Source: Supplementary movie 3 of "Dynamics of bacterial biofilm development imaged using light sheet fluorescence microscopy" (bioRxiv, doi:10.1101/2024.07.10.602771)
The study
The authors grow biofilms of Staphylococcus aureus and Pseudomonas aeruginosa, alone or together, on the inner wall of a transparent FEP tube (inner diameter 300 µm) at 37 °C. Fresh clear medium (MIX6) is pumped slowly through the tube, and growth is followed by light sheet microscopy.

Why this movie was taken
It is the coculture started with equal optical densities of the two species (OD600 0.01 each); another movie uses more P. aeruginosa. S. aureus expresses mCherry2-L from the constitutive capA promoter (shown orange; the opening title card writes mCherry in red). P. aeruginosa expresses msfGFP from an inducible promoter, with inducer in the inoculation medium (green). Cells were left to attach for 4 h before unattached cells were washed away. The single view looks at the side of the tube; the matching figure uses maximum intensity projections. Images were taken every 30 min for 40 h, with a clock in hours at lower right. There is no scale bar; the stated imaging area is about 373 µm square.

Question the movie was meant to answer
How do the amount, arrangement and distribution of each species on the tube wall change over time when both are seeded at equal OD600?

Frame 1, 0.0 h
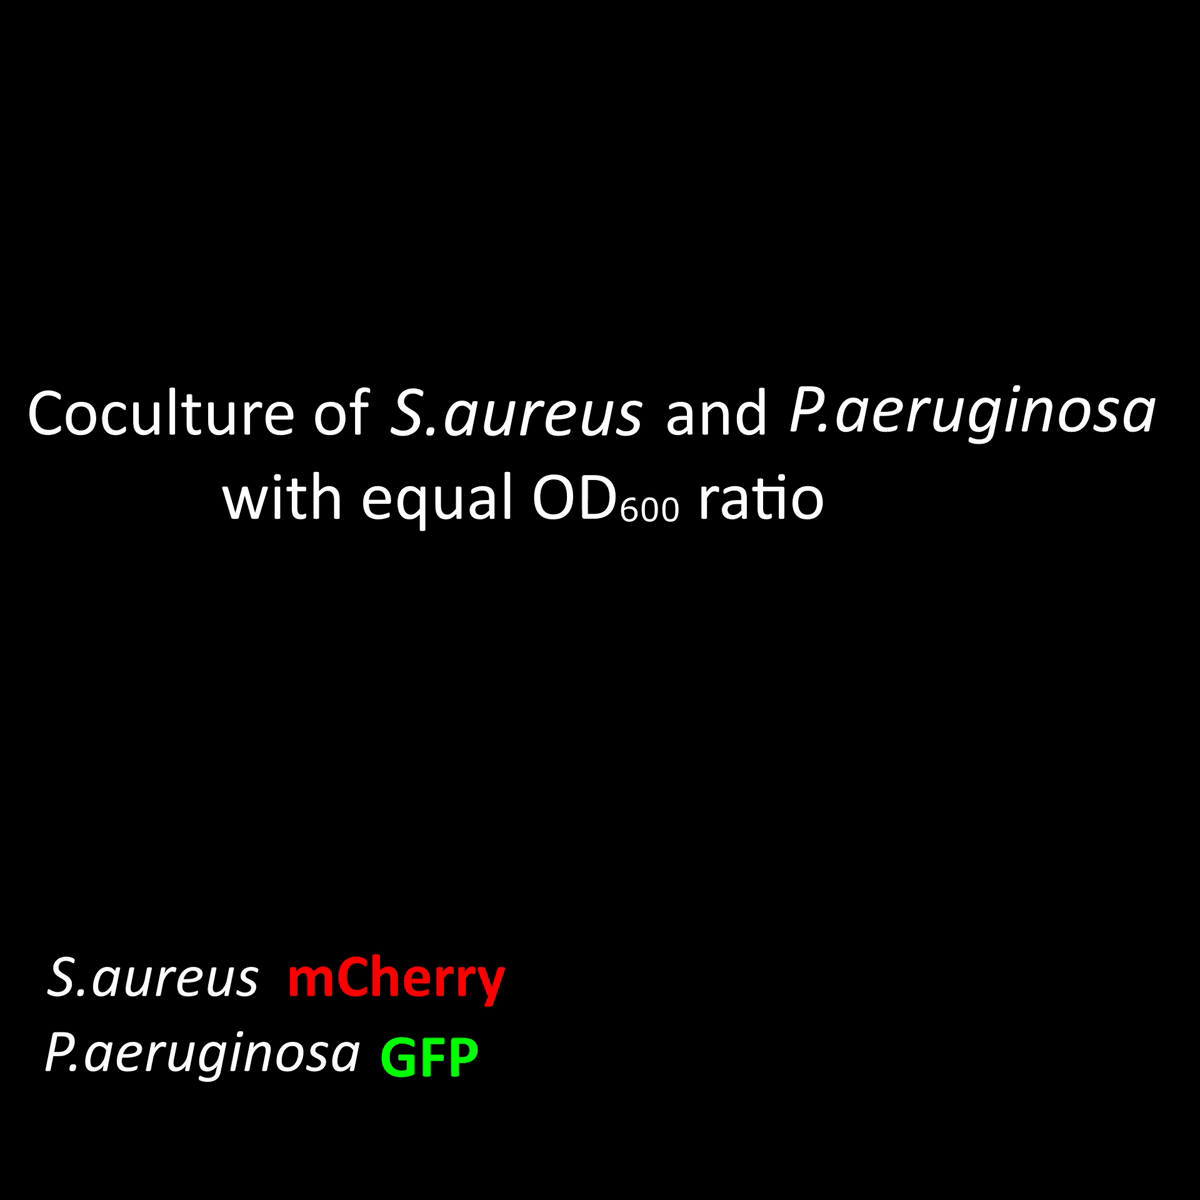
Two bacteria that often share chronic wounds and cystic fibrosis airways are about to compete for the inner wall of a narrow, perfused tube. Staphylococcus aureus is a non-motile coccus that sticks through surface adhesins and typically builds clusters, because its daughter cells stay together in a matrix of polysaccharide, protein and extracellular DNA. Pseudomonas aeruginosa is a rod that swims with a flagellum, crawls with type IV pili and makes its own matrix. In other cocultures it often suppresses S. aureus with respiratory inhibitors such as HQNO and pyocyanin and the lytic protease LasA, though flow can wash such secreted factors away and weaken this effect.

Equal optical density does not guarantee equal numbers of attached cells, so the experiment asks which species holds and expands on the wall after 4 h of attachment and a wash. Constitutive mCherry2-L should track S. aureus biomass fairly directly. The GFP signal needs more caution: if inducer is absent from the perfused medium, growing P. aeruginosa would dilute its stable msfGFP and dim without dying.

This frame is only the title card naming the species and reporters, so the founding population's density, mixing and physiological state cannot yet be judged.

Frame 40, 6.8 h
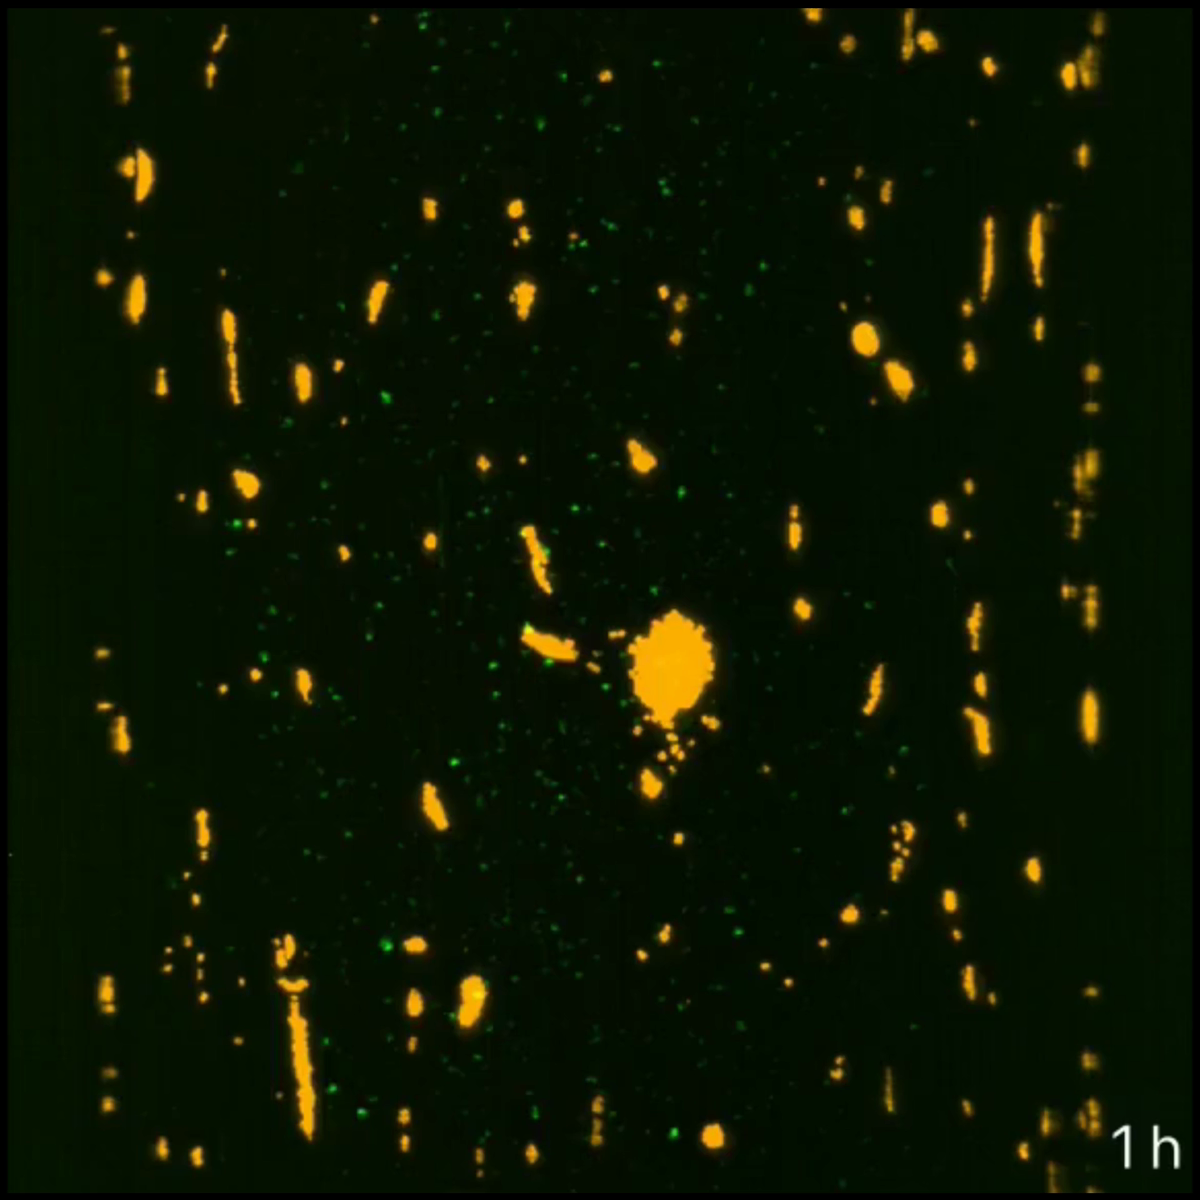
By 1 h on the movie's own clock, the two species have colonised the wall in different ways. S. aureus sits in compact mCherry-bright clusters separated by bare wall, while P. aeruginosa is spread as many faint GFP specks, mostly single cells or tiny groups. A few specks touch S. aureus clusters, but the species are largely apart, so contact or killing is not yet evident.

The largest S. aureus cluster is roughly 25–30 µm across, probably too big to have grown from one cell since seeding, so it likely landed as an aggregate, though bright signal can exaggerate its size. Small satellites beside it could be shed cells or separate settlers. Many clusters lie in strings along the tube, consistent with flow dragging cells or daughters along the wall; near the sides, curvature also narrows them in projection.

S. aureus therefore appears to lead in biomass, but not necessarily in founder number, and weak GFP may undercount P. aeruginosa.

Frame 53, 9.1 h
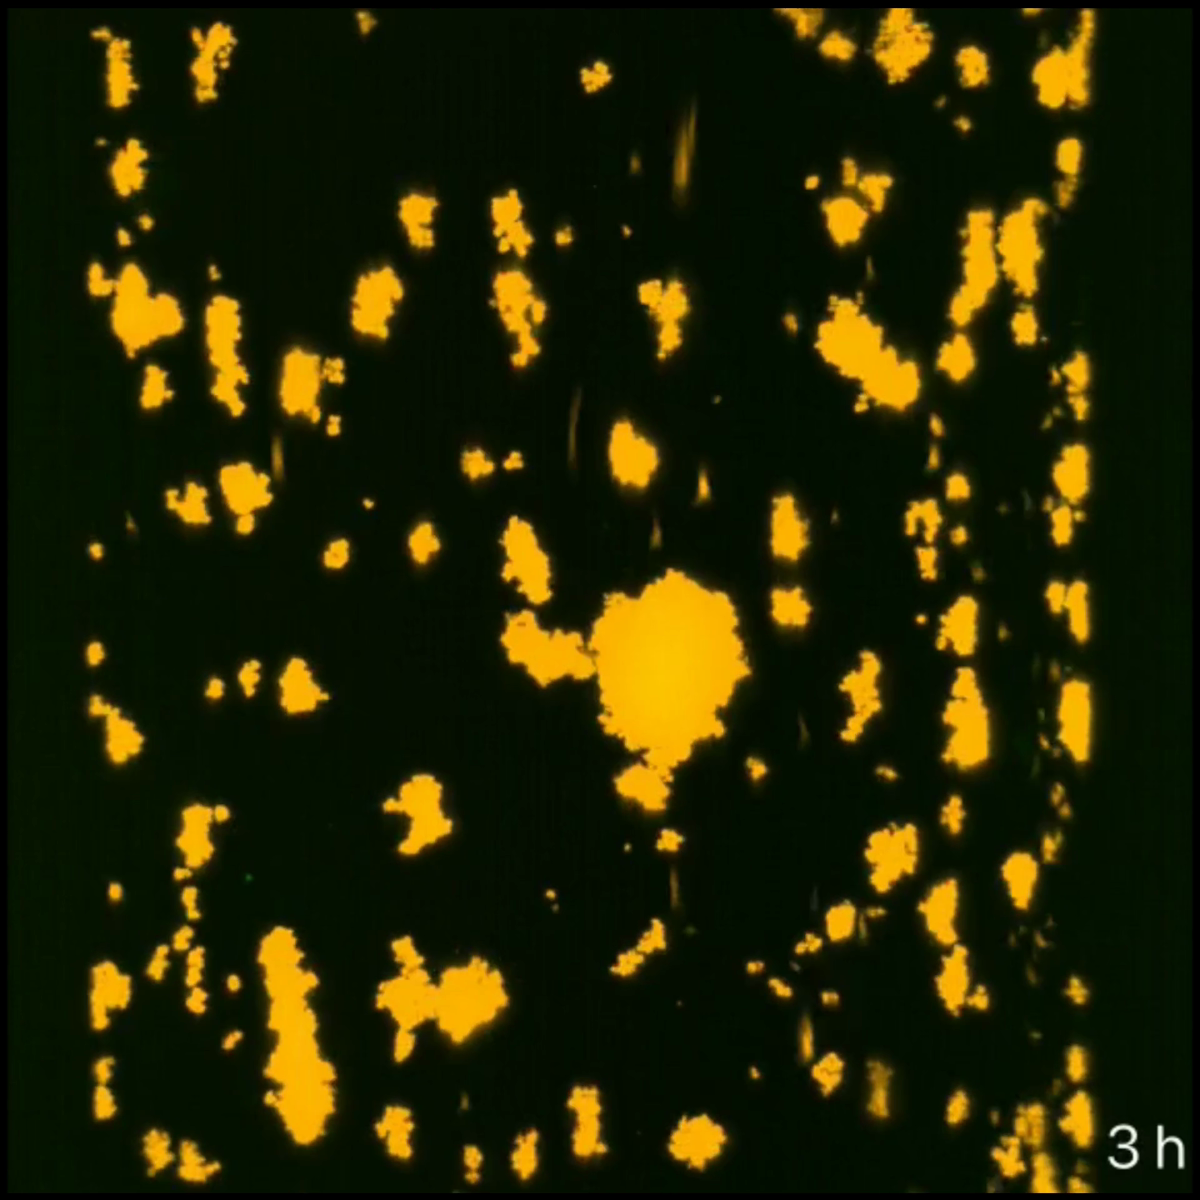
S. aureus is expanding while visible P. aeruginosa nearly vanishes from the wall. Constitutive mCherry2-L grows with the clusters: the largest roughly doubles its diameter in about 2 h, an area gain of about threefold that fits rapid division with daughters retained. Neighbouring clusters fuse and the satellites join the main mass, so at least some of the merging comes from outward growth.

The GFP specks are lost mostly within one 30 min step, leaving a few faint streaks. Diluting a stable protein over about one division should only halve its signal, so P. aeruginosa probably detached, although a display or detection change could hide dim cells. The earlier statement that it had colonised the wall was therefore too strong.

S. aureus also sheds biomass by 3 h: one cluster becomes smaller and ragged, another seems to have partly slid along the tube, and blurred mCherry streaks appear, probably loose clumps moving during the scan. Nothing here demonstrates killing.

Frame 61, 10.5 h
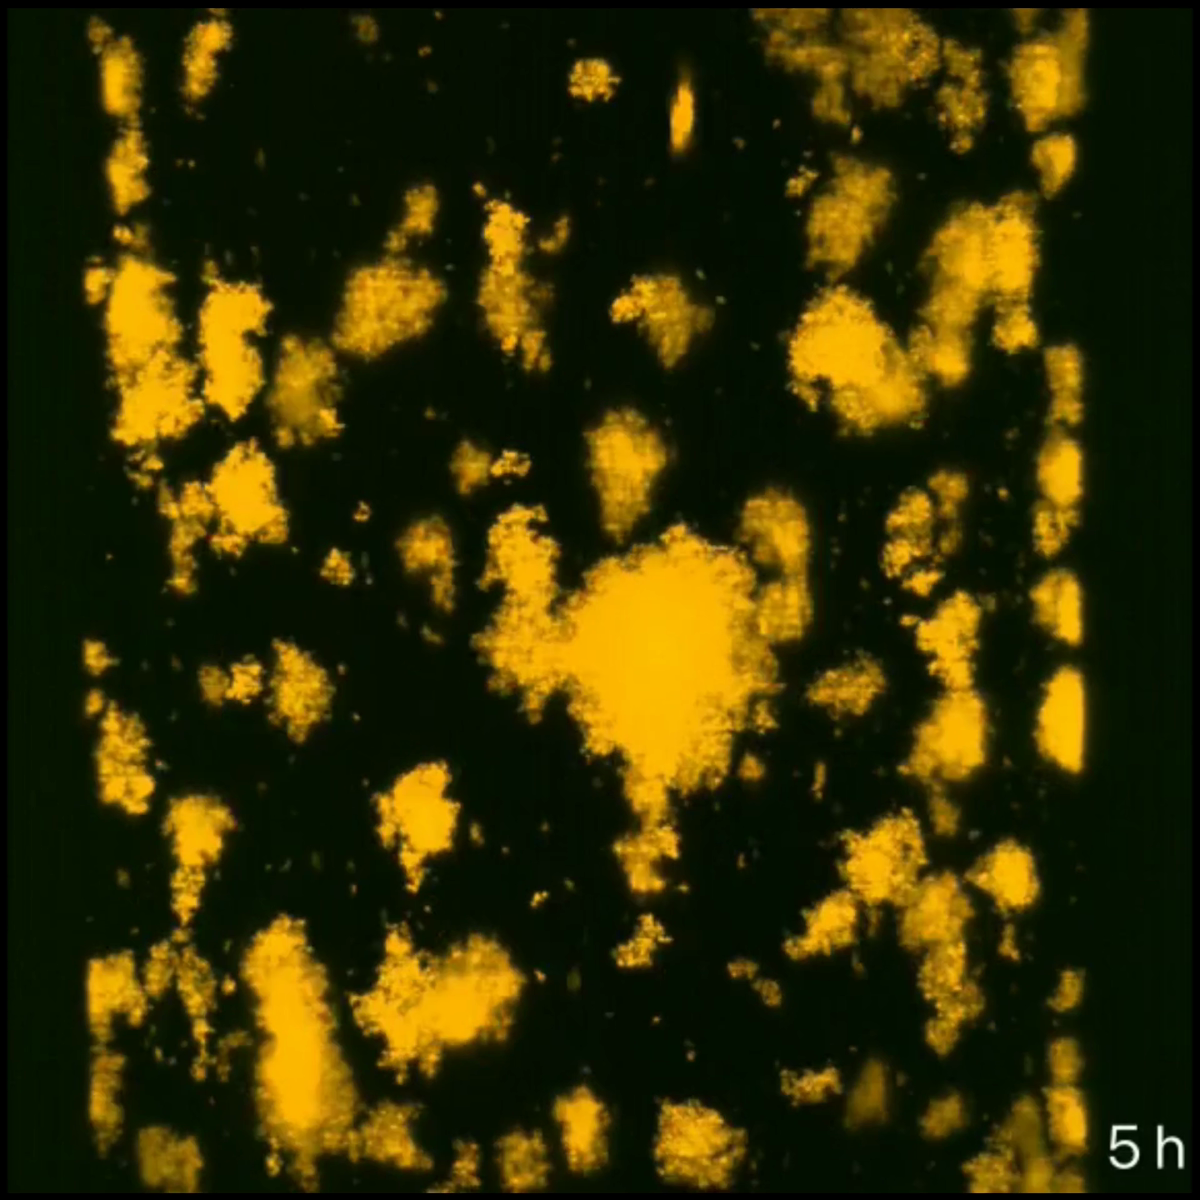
S. aureus keeps expanding, but its biofilm is becoming less compact. The largest cluster widens from roughly 47 to 60–65 µm, a slower area gain than before, and absorbs its neighbours on one side while touching a newly fused pair on the other. One satellite is displaced along the tube yet stays joined by a strand, and other clusters form tails in the same direction, suggesting that flow stretches a cohesive, deformable matrix.

From about 4.5 h, many clusters turn ragged, patchy and dimmer without losing area. Looser packing or partial dispersal of cells would fit, perhaps through nuclease- or protease-driven matrix loss as in other S. aureus biofilms. Low oxygen slowing mCherry maturation, light scattering or display scaling could also contribute, so dimming is not proof of death.

Sparse dim specks reappear between clusters within 30 min of 3 h, a few with a GFP tint; the earlier near-disappearance of P. aeruginosa may therefore have been partly a detection effect. S. aureus remains dominant.

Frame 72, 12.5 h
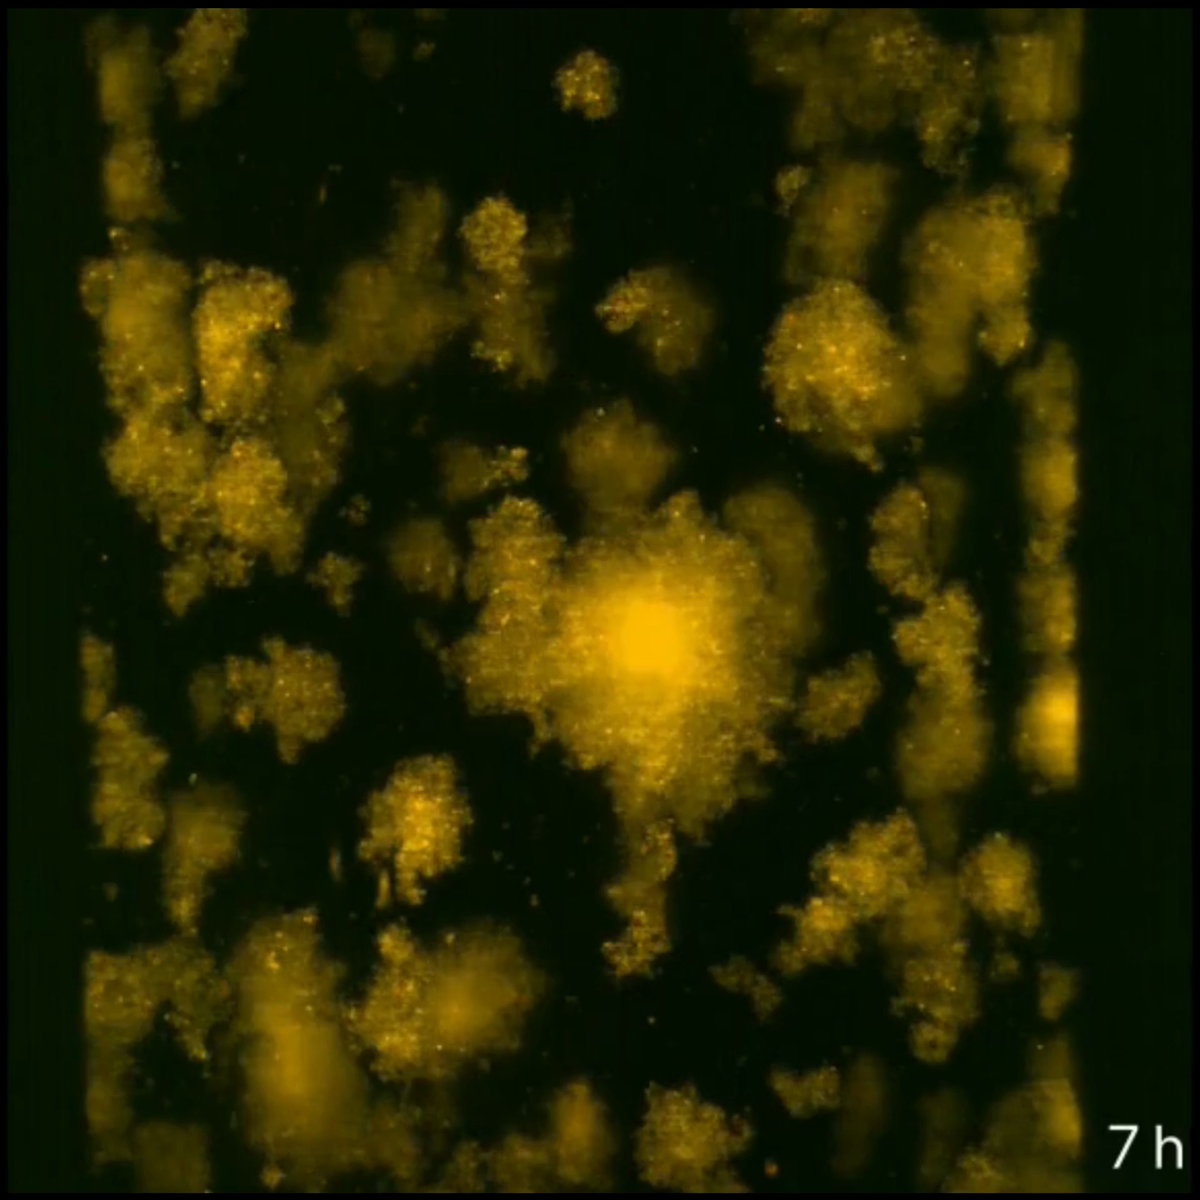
S. aureus still expands as its mCherry2-L signal falls, so brightness no longer tracks biomass. A small isolated cluster widens from about 15 to 19 µm in 2 h, roughly doubling in volume if it is dome-shaped. Neighbouring clusters merge on one flank of the tube, and the main mass extends its tail until it joins a small cluster further along.

The dimming is gradual and affects clusters of every size, including small, exposed ones. That weakens my earlier suggestion of dispersal or looser packing. Growth diluting mCherry2-L faster than it is made or matures would fit, perhaps as oxygen falls throughout the tube, but display rescaling could look the same. The main cluster's core stays brightest, probably because it is densest or thickest, so hypoxia confined to its interior is not supported.

Bright points now stand out within many clusters, perhaps cells that retained more reporter. A few look slightly GFP-tinted, but P. aeruginosa inside them is unproven. Free specks become scarcer, and it gains no visible ground.

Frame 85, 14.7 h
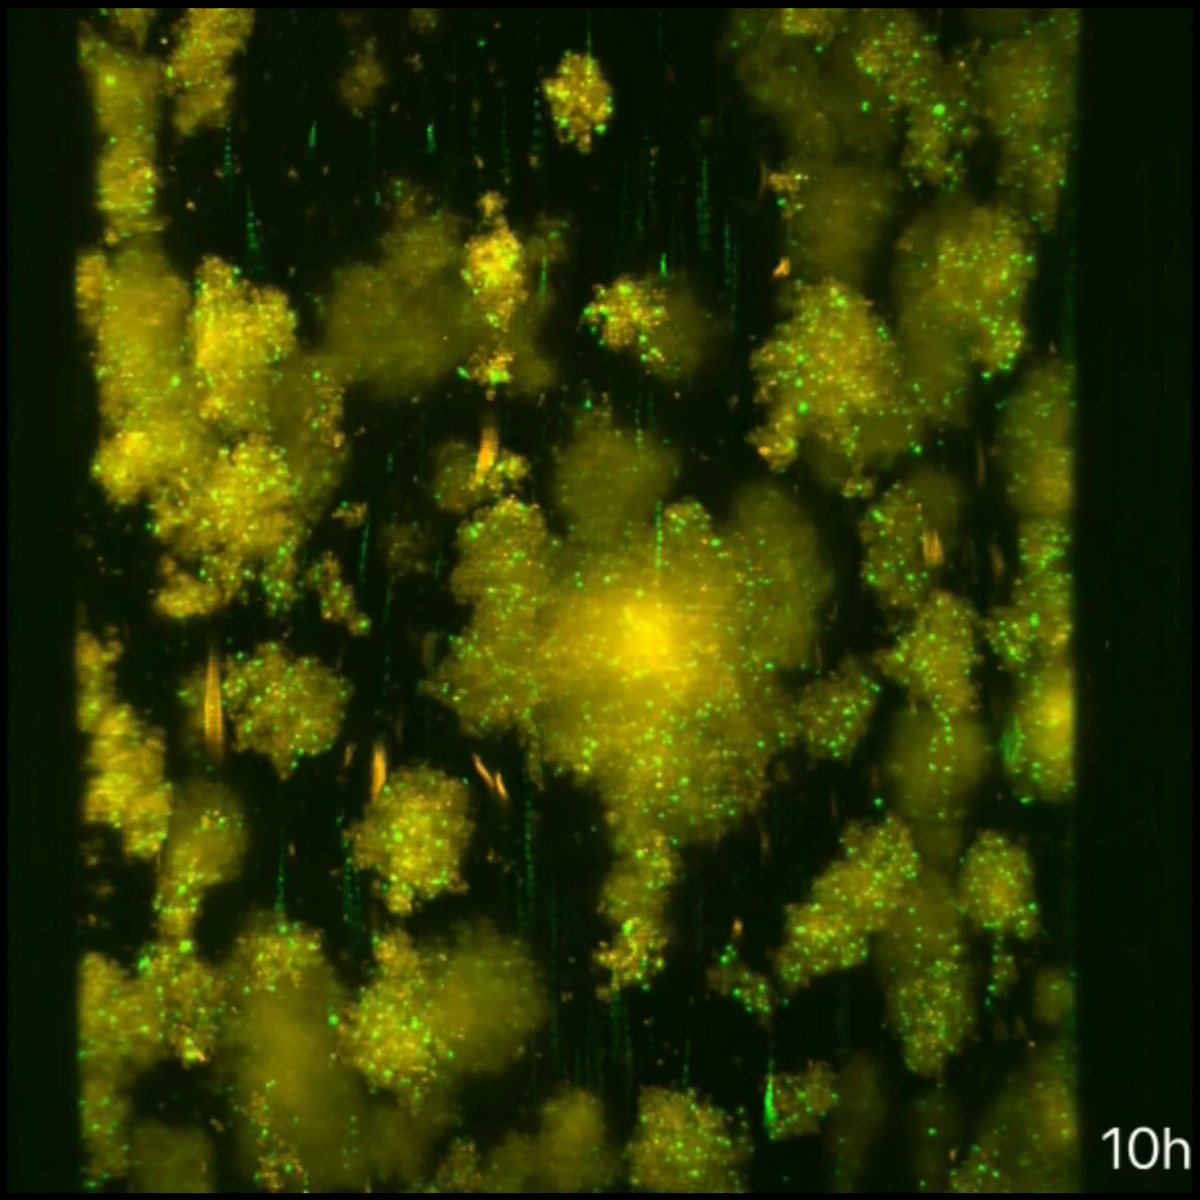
P. aeruginosa now shows up as hundreds of GFP points on or within S. aureus clusters, while the wall between them stays sparsely occupied. S. aureus aggregates therefore probably hold P. aeruginosa through adhesion, trapping or shelter from flow, although a projection cannot separate surface cells from embedded ones. The points appear across the whole tube in the step that reaches 9 h on the movie's clock, too suddenly for division alone, and do not increase further by 10 h. Synchronous reporter activation or a wave of settlers is possible, but the accompanying GFP-channel haze suggests a detection or display change revealing cells already there. My earlier inference that P. aeruginosa had probably detached is weakened.

Thin GFP streaks along the tube are probably cells carried by flow or swaying on tethers during the scan; thicker mCherry streaks suggest moving S. aureus clumps. S. aureus still expands, but more slowly and unevenly: the main mass keeps nearly the same outline, whereas the small isolated cluster gains about half its area, partly as an extension along the flow. A cluster beside the main mass disappears and others lose portions, so shedding offsets some of this growth. There is no clear evidence of killing.

